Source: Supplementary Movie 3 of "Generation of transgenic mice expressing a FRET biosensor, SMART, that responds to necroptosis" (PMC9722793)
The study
The authors made transgenic mice carrying SMART, a FRET biosensor built from a fragment of the MLKL pseudokinase domain between the fluorescent proteins Ypet and ECFP. It is designed to follow MLKL activation by RIPK3, a step in necroptosis (a regulated form of cell death). They test what it reports in cells and tissues from these mice.

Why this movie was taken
It extends the tests from macrophages to another cell type, embryonic fibroblasts (MEFs) from SMART mice. The cells were given TNF, BV6 (an IAP inhibitor) and zVAD (a caspase inhibitor); the text indicates primary MEFs pretreated with IFNβ. Single panel, live fluorescence microscopy, 60× objective. Pseudocolour codes the FRET/CFP ratio; no colour key is visible in the frames shown, but blue to red usually means low to high. The printed clock runs from 30 to 175 min over 30 frames, so about 5 min apart. Scale bar probably 20 µm, as in the matching figure.

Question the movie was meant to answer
Does the FRET/CFP ratio in these cells change over time under this treatment, and what happens to the cells themselves?

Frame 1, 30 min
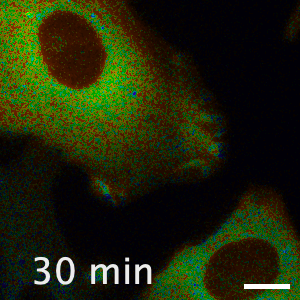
These mouse embryonic fibroblasts have been pushed toward necroptosis but still look alive and intact. From other work, TNF engages TNFR1 and recruits RIPK1. BV6 removes cIAPs, which normally ubiquitinate RIPK1 and hold it in survival signalling, while zVAD blocks caspase-8, which would otherwise trigger apoptosis and restrain RIPK1 and RIPK3. RIPK3 can then assemble with RIPK1 and phosphorylate MLKL, which oligomerises and permeabilises the plasma membrane. IFNβ pretreatment probably raises levels of pathway components such as MLKL. SMART carries only a pseudokinase fragment, so it should report the RIPK3–MLKL step through altered FRET rather than kill the cell itself.

At 30 min, presumably after stimulation, two well-expressing cells hold SMART throughout the cytoplasm at an intermediate ratio, the lower one slightly lower than its larger neighbour. Smooth oval nuclei contain little sensor, so their apparently high ratio is weakly supported, as are values in the thin margins and the dim adjoining cell. The large fibroblast remains spread, with short streaks at its edge that could be ruffles or adhesion sites. No swelling, rounding or loss of cytoplasmic sensor suggests membrane rupture. This is the starting point for comparison; one frame cannot show whether MLKL activation has begun.

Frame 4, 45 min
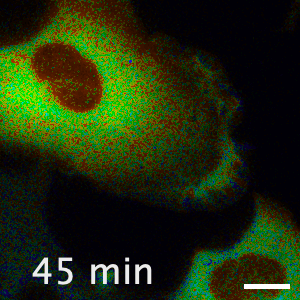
The large fibroblast is still alive and motile, with an actin-driven front that keeps remodelling and no sign of membrane failure. Its edge folds gather into a thin, nearly continuous rim by 40 min, then break up as a broad lamella pushes outward by 45 min, a few micrometres along most of the front but up to about 20 µm on the side toward the smaller fibroblast. This turnover within minutes favours ruffles over the adhesion sites I allowed for earlier.

The cell body is moving too: the nucleus shifts roughly 10 µm, becomes elongated and indented, and a sensor-poor gap opens behind it as the cell narrows there. Actomyosin contraction probably pulls the rear in and squeezes the nucleus, and thicker cytoplasm could explain the brighter SMART signal beside it. The smaller neighbour draws in its flank, leaving a concave margin.

SMART stays cytoplasmic at an intermediate ratio, with no sustained rise. RIPK3 therefore has probably not yet engaged the sensor detectably, although upstream assembly could be under way unseen. Such motility needs intact membranes and energy, so these cells appear to precede necroptotic execution.

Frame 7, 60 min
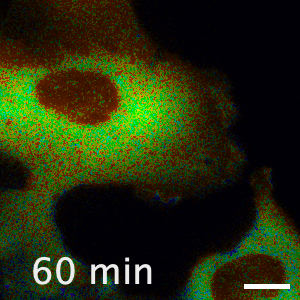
The large fibroblast is still alive and is changing direction: it sends a broad new process along or over the dim, low-ratio neighbour. A rimmed lobe appears there at 55 min and looks continuous with the cell body by 60 min. On the opposite flank the bright cytoplasm draws back and exposes a dim band, probably a second neighbour that the large cell overlapped, although thinned cytoplasm is possible. The nucleus moves about 10 µm away from that flank, turns and loses its indentation, so the squeeze on it has probably eased. The side I called the rear was therefore not a fixed rear.

Ruffles sharpen along the free edge at 50–55 min, then loosen. Round sensor-free compartments appear just behind them and change within minutes. They are probably macropinosomes closing from ruffles, though early vacuolation from stress is possible. The smaller fibroblast also extends a narrow process into the gap.

SMART remains cytoplasmic at an intermediate ratio in both bright cells; the higher-looking ratio of the dim band rests on weak signal and may belong to another cell. Detectable RIPK3–MLKL engagement and membrane failure are still absent.

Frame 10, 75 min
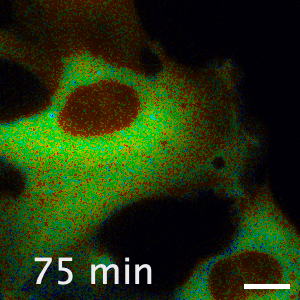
The large fibroblast veers toward its free edge while keeping the process it laid over the low-ratio neighbour. Its nucleus travels about 10 µm, now mainly toward the free edge, and a gap opens behind it beside the second dim neighbour at 65 min and widens strongly by 75 min. Detachment and actomyosin pulling at this trailing side probably drive the shift. The process over the low-ratio neighbour does not withdraw; its cytoplasm spreads into the gap between the two bright cells, so the cell is advancing on two sides at once. The dim band I first saw at 60 min now has a distinct border against the bright cell, which strengthens its reading as a separate fibroblast.

At the front, a ruffled edge at 65 min splits into lobes by 70 min and fills out again by 75 min, reaching the smaller fibroblast's process. Round sensor-free compartments, up to about 5 µm wide, form in these lobes and change number within minutes, which strengthens the macropinosome reading without excluding stress vacuoles.

SMART stays cytoplasmic at an intermediate ratio, with no clear rise. Detectable RIPK3–MLKL activation has still not appeared, and active migration and sensor retention argue against membrane rupture.

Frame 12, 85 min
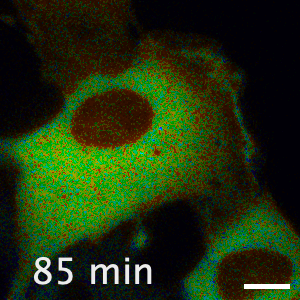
The large fibroblast is still migrating toward its free edge, so its cytoskeleton and membrane remain functional. Its nucleus advances about 7 µm while the trailing side retracts, and by 85 min its cytoplasm has also drawn partly off the low-ratio neighbour. At the front, the notch beside the second dim neighbour fills by 80 min, and a broad lamella spreads about 10 µm there by 85 min, probably driven by actin polymerisation. The adjacent edge gathers again into a thin ruffled rim.

A round sensor-free compartment lies about 12 µm deeper in the cytoplasm at 80 min than its likely counterpart did at 75 min. By 85 min only a smaller one remains near the nucleus. If these are the same vesicle, inward transport and shrinkage fit a maturing macropinosome better than a swelling stress vacuole. The low-ratio neighbour also shows a dim process in the gap between the bright cells.

SMART shows no uniform ratio rise in either bright cell, despite scattered high-ratio points beside the nucleus. Detectable RIPK3–MLKL engagement therefore remains unproven, and SMART shows no leakage.

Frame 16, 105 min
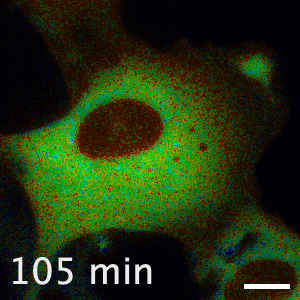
The large fibroblast is still protruding and probably taking up fluid, both of which need a working cytoskeleton and membrane. Its front pushes out in a broad lobe, reaching about 20 µm beyond its 85 min position on one side, while the nucleus follows by only about 5 µm. By 105 min cytoplasm gathers into a thick, sensor-rich fold at the front corner, probably a large ruffle.

Two round compartments near this front at 95 min seem to travel inward by 105 min, the larger covering roughly 20 µm and shrinking from about 4–5 µm through 3–4 µm at 100 min to about 2 µm. This strengthens the macropinosome reading over swelling stress vacuoles.

The smaller fibroblast withdraws its flank from the gap by over 10 µm, and from 100 min an elongated sensor-poor cleft opens beside its nucleus. A surface fold, or a seam where the two cells overlap, could explain it.

SMART shows no sustained ratio rise or leakage in either cell, so RIPK3–MLKL activation remains undetected. The low-ratio cleft margin is too local and thin to interpret.

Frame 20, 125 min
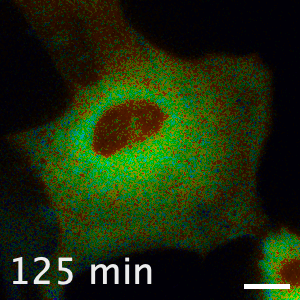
Both fibroblasts leave exploratory movement and begin to contract. In the smaller cell the change is abrupt: by 115 min its nuclear outline has shrunk, from about 30 µm across at 110 min to roughly 20 µm in the part still in view, and by 125 min its flank has retracted nearly 30 µm and the cell is compact and brighter than its neighbour. The cleft opened into a gap by 110 min, favouring a seam between separating cells.

The large fibroblast follows. Its front advances and fills the notch until about 115 min, then the ruffled corner disappears and the edge withdraws about 7 µm by 125 min. No large macropinosome-like compartments remain, so ruffling and fluid uptake have probably slowed. Its nucleus flattens along one side from 115 min, then indents and loses about a quarter or more of its outline by 125 min. Cytoskeletal squeezing reversed earlier, but shrinkage from early injury is now also possible. Sensor becomes more even across the formerly thin front, as if cytoplasm is redistributing.

SMART remains cytoplasmic. The smaller cell's ratio may drift up slightly at 120–125 min, but neither cell shows a convincing rise, so RIPK3–MLKL engagement and rupture are not established.

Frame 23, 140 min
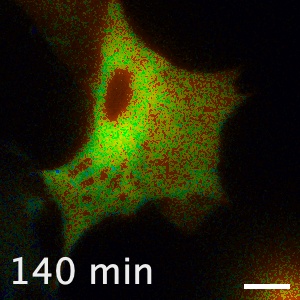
Both fibroblasts now probably enter necroptotic execution, with SMART giving its first sustained ratio rise. In the smaller cell the shift is visible by 130 min; in the large one it builds through 135–140 min, including bright cytoplasm beside the nucleus, so weak-signal noise cannot explain it. This fits RIPK3 acting on MLKL: in other work this rise needs both proteins and is absent in apoptosis (PMC6203740). Altered pH or crowding in a shrinking cell could still contribute.

Contraction comes first. The large cell's nuclear outline has already halved by 130 min, while its ratio is unchanged, and falls to roughly a quarter to a third of its 125 min area by 140 min. Such shrinkage without rebound makes injury likelier than the earlier reversible squeezing. The cell draws in from nearly all sides, its front withdrawing about 20 µm and leaving concave margins between points that probably still adhere. Sensor-poor streaks from 130 min become patchy holes, perhaps vacuoles or thinned cytoplasm. A faint lobe is uncovered at the retreating edge by 140 min, either a thin remnant or a neighbour's process that lay beneath.

The smaller cell becomes a diffuse high-ratio glow by 135 min, probably rounding up out of focus, though rupture is possible. The large cell retains SMART, so gross rupture has not occurred there.

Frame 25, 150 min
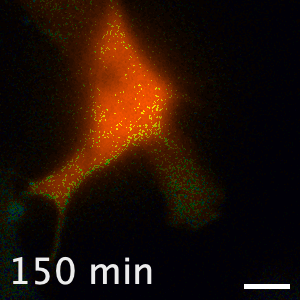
The large fibroblast now commits to collapse as its SMART response strengthens. The ratio rises in a mixed pattern by 145 min and is high almost throughout the bright cell body by 150 min, consistent with widespread RIPK3–MLKL activation. The low-ratio neighbour keeps its ratio, which argues against a field-wide imaging drift; the other dim neighbour already read high and is no test. In the same study, macrophages dying by pyroptosis contract and fade with a falling ratio, so contraction alone need not raise it, though pH or crowding could still contribute here.

Contraction accelerates: the free flank draws in first, then its last anchored point releases after 145 min and recoils about 20 µm, while another process thins to a tether. The sensor-poor holes close, and the nucleus blurs into a faint shadow, probably because the thickening cell lifts cytoplasm out of focus. Strong SMART retention means gross rupture has still not occurred here.

The uncovered lobe stays in place and keeps an intermediate ratio while the body turns high. It therefore probably belongs to a neighbour that the large cell had overlapped. The smaller cell's bright glow is gone by 145 min, but a faint low-ratio haze remains in its place, which favours rupture in place over floating away.

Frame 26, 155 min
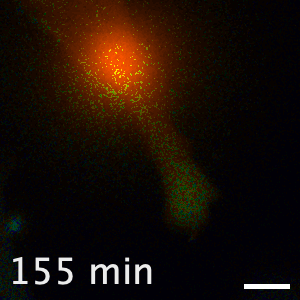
The large fibroblast now rounds up, losing most of its remaining grip on the substrate. Within five minutes the process that ended in a tether disappears, its tip apparently recoiling more than 40 µm. The bright cell body shifts about 20 µm the same way and condenses into a diffuse glow. Adhesions have probably failed under cortical tension, lifting the cell above the focal plane; this also explains why its outline and nuclear shadow are lost. The smaller cell passed through a similar glow before it faded.

The uncovered lobe stays nearly in place but narrows, and it continues as a tapering strand to the edge of the glow. On the far side of the glow lies the second dim neighbour, roughly in line with the strand, so the lobe is probably the end of that neighbour's process passing beneath the rounded cell. It still reads intermediate, unlike the high-ratio core, as expected for a separate cytoplasm.

SMART keeps a high ratio in the bright core, so the earlier response persists, consistent with continuing RIPK3–MLKL activation. The surrounding halo could include leaked sensor, but defocus explains it equally well. The bright core shows that much sensor remains, without excluding partial membrane permeabilisation.

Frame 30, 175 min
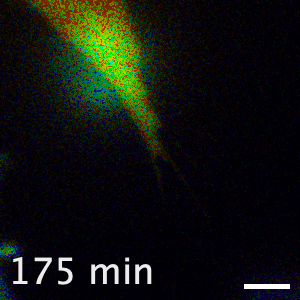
The large fibroblast probably completes necroptotic lysis here, losing its SMART signal over about 15 min. At 160 min the defocused glow is still as strong, relative to the adjoining process, as at 155 min, but its ratio has begun to slip. By 165 min the glow weakens and reads intermediate, and by 170 min it is fainter than the process and mostly low. Escape of sensor through a ruptured membrane fits best. A faint low-ratio residue stays close by, much as one persists where the smaller cell died, which argues against both cells simply floating away. The falling ratio need not mean RIPK3–MLKL signalling reversed, since little sensor remains to report it.

As the glow fades, the lobe and strand are seen as the end of one sharp process that widens past the field edge, confirming that they belong to the second dim neighbour. This process thins, then withdraws about 45 µm after 165 min, leaving fine retraction fibres. Its retained SMART indicates no gross rupture, and its intermediate, noisy ratio cannot separate ordinary tail retraction from early necroptotic contraction. Its apparent brightening probably reflects display rescaling as the dying cell dims.

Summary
TNF with BV6 and zVAD removes both the cIAP and caspase-8 brakes, so RIPK1 can engage RIPK3, which activates MLKL; this is known from other work. There, SMART's FRET rise needs RIPK3 and MLKL and tracks MLKL oligomers moving to the plasma membrane (PMC6203740).

From 30 to about 110 min, the large fibroblast migrates, ruffles and probably takes up fluid, while SMART stays cytoplasmic at an intermediate ratio. Upstream assembly may proceed unseen. The smaller cell's nucleus shrinks in outline by 115 min and the cell compacts; the large cell's front withdraws and its nucleus shrinks by 125 min.

The ratio rises in the smaller cell by 130 min; its glow is gone by 145 min, leaving a faint low-ratio haze. In the large cell the ratio builds from 135 min and is high almost throughout by 150 min, as the cell contracts and its adhesions release. The cell rounds into a defocused glow by 155 min, its ratio starts to fall at 160 min, and its signal fades from 165 min, probably through lysis. A neighbour's process, uncovered by the collapse, retains SMART but retracts.

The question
Yes, the ratio changes: it is steady at 30, 75 and 105 min, rises from 130–140 min, is high at 150 and 155 min, and falls from 160 min, to low by 170–175 min as signal is lost. The cells first migrate, then contract, round up and fade. The movie answers the descriptive question clearly for the large cell and partly for the smaller one, which soon leaves focus.

It supports necroptosis only in part. The low-ratio neighbour shows no matching rise, and in the same study's pyroptosis movie macrophages contract and fade with a falling ratio, so neither drift nor contraction alone readily explains the rise. But there is no membrane-integrity dye and no untreated or RIPK3-inhibited cell here, so lysis is inferred, and pH, crowding or light damage could contribute. Brightness appears rescaled between frames, so sensor loss cannot be measured absolutely. Two responding cells cannot establish typical timing.

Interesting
1. Contraction and nuclear shrinkage begin before the clear ratio rise in both cells, by about 10–15 min. The large cell's nuclear outline has halved by 130 min with its ratio unchanged. Cytoskeletal stress may precede detectable MLKL engagement, or the sensor may lag. Fairly sure of the order, unsure of the cause. Test: image SMART with actin and nuclear markers, with RIPK3 or myosin inhibitors.

2. Macropinosome-like compartments appear by 50 min, some apparently moving inward and shrinking (one from 4–5 to about 2 µm in 10 min), and the large ones are gone by 110 min. Fluid uptake may stop before execution. Moderately sure of their identity, unsure of any link to death. Test: add fluorescent dextran and compare treated with untreated cells.

3. Both dying cells pass from a high ratio to a faint low-ratio residue, within 5 min in the smaller cell and about 15–20 min in the large one, while the neighbour's process stays intermediate. Low ratio may mark a ruptured cell rather than reversed signalling: the sensor could be lost or altered, or autofluorescence could dominate. The neighbour may respond later or resist. Moderately sure of the pattern, unsure of the cause. Test: measure both channels separately with a membrane-impermeant dye, follow neighbours longer, and stain for phospho-MLKL and RIPK3.

